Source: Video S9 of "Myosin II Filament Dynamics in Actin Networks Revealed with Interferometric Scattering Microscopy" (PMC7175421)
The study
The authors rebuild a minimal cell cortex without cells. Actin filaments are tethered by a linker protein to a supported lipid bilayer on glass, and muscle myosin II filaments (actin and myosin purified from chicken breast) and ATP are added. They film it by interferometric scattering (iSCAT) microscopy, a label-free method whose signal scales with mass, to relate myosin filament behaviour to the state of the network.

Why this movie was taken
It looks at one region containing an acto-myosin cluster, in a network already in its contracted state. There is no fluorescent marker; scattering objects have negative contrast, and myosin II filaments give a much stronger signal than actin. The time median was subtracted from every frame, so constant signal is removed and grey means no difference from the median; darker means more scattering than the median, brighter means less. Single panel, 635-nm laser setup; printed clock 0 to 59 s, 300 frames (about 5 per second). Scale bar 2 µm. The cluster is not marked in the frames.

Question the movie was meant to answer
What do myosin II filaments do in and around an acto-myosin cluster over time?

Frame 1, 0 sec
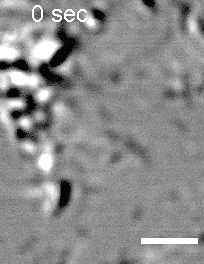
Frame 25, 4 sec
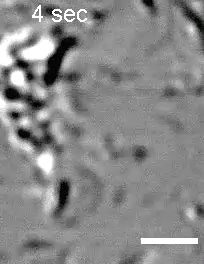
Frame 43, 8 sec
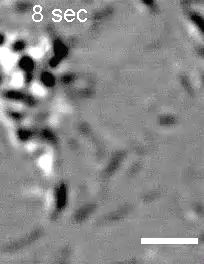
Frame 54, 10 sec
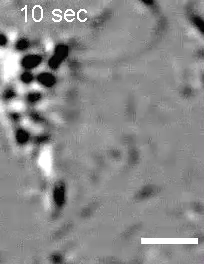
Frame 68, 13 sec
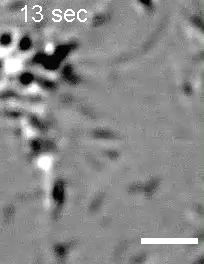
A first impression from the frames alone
Nearly one-way myosin traffic toward a cluster that has already contracted. The frames show faint and large rods repeatedly making straight runs that end nearer the flank, still in use at frame 300; the notes counted about 75 of about 80 runs ending nearer the core. Established knowledge: myosin II heads move toward actin barbed ends. Inference: actin here is polarity-sorted with barbed ends toward the cluster, so the contracted state would be a steady myosin sink rather than a static end state. Inflow without visible swelling implies loss, perhaps out of plane or below detection, which the movie does not show directly.

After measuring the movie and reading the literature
Myosin runs one way into a contracted cluster
Beside one cluster in an already contracted artificial cell cortex, most myosin filaments that made sustained runs (32 of 38) ended nearer the cluster throughout the minute filmed; this is real, but the authors already describe it and show this movie to illustrate it.

The question was whether a cluster in an already contracted network still receives myosin, and whether the traffic is one-way. Three tests could not be run: an actin polarity probe, a mass balance from raw contrast, and a repeat at another cluster. What follows describes one flank in one movie.

Myosin does keep arriving. Automated linking with no direction prior found 32 of 38 sustained runs ending nearer the core, in similar proportion in each third of the movie. Space-time correlation in small windows gave 53 of 62 directional windows pointing toward the core, and shuffled frames lost direction. Counted automatically along hand-drawn lanes, 21 of 21 fast streaks run toward the cluster; time reversal flips all of them and shuffling removes them. Planted outward rods were detected, clearly on the flank and weakly in one long lane. The first reader's ~75 of 80 is a little high for the field as a whole.

Several measurements narrow the claim. Relative to the nearest cluster edge only 21 of 38 runs get closer, because the lower lanes first move away from the cluster's tail before bending into the flank. About a fifth of random points score as well as the core. Window directions agree between the first and last thirds in only 39 of 64, and the upper area has no stable direction. A right-hand lane carries no clear traffic. The window test would also miss a minority of outward runs. So the result is coherent, partly shifting lanes that end at this flank, not a proven sink at the centre.

Mechanism: myosin II walks to actin barbed ends (established; stated for membrane-bound actin in PMC3545444). One-way lanes therefore imply mostly uniform polarity with barbed ends clusterward. That is an inference. Bulk actin flow is an unlikely carrier: the paper's actin speeds stay below 50 nm/s in this state, against 0.2-0.5 µm/s here. Slow kymograph bands leave room for a minor slow component. Loss inside the cluster cannot be tested in a median-subtracted, clipped movie.

The source paper already says this. In contracted networks myosin filaments move continuously into clusters from multiple directions, clusters do not grow, filaments detach at the core or perhaps stack out of plane, and turnover may sustain constitutively active zones. The legend of Video S9 describes the flow into the cluster, and Fig. 4 A,B is built on this movie. What is added here is a direction count and the shape of the entry lanes, a modest detail in one field that no other movie could repeat.

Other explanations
1. The actin network contracts and carries myosin inward (10% for the fast traffic). For: slow clusterward bands appear in the kymographs and slow lagged correlation is positive toward. Against: fast streaks at 0.28-0.52 µm/s are several times the 50 nm/s actin limit.
2. A locally coherent swirl or lane field unrelated to the cluster that happens to point left (15% as the whole account). For: many off-core points score as well; only 21/38 runs approach the edge; Fig. 3D shows curved and circular tracks across the field at 16 min. Against: runs starting at y 100-150 beside the flank are 12 of 12 inward by either measure, and lanes bend into the flank.
3. Linking or drift artefact (below 3%). Against: shuffled frames give no streaks, time reversal flips 21/21, lanes point in different directions at once, and planted outward rods are recovered.

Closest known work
PMC7175421 (opened, the source): same movie, same claim, including continuous inflow in the contracted state, no growth, and loss in or above the core. Left as new: only the counts (32/38 runs, 21/21 lane streaks) and the description of curved entry lanes.
PMC3545444 (opened by keyword passages): membrane-bound minimal cortex; myofilaments walk with the leading end toward the barbed end and actin coalesces into foci. The passages seen did not describe continued myosin inflow into finished foci.
PMC9618044 (not opened; title and opening in search): myosin turnover controls contractile instability in isolated cytokinetic rings; related idea, different system.
PMC4847874 (not opened; title and opening in search): simulations of contraction and polarity alignment.

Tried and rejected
- Distance to nearest cluster edge as the inward measure: 21/38, no bias, because lower lanes run along and away from the tail.
- Random reference points as a specificity test: one field cannot single out the core.
- Lane stability across thirds: only partial, 39/64 windows from first to last, so 'fixed lanes' was dropped.
- Cluster grey level as a mass balance: flat, but weak after median subtraction and clipping.
- Window test with 40 outward rods added to the real movie: inward only fell to 47/64, so it is insensitive to a minority outward flow; planted rods in L1 were only weakly recovered.
- Other movies as repeats: too slow, too short or too small.

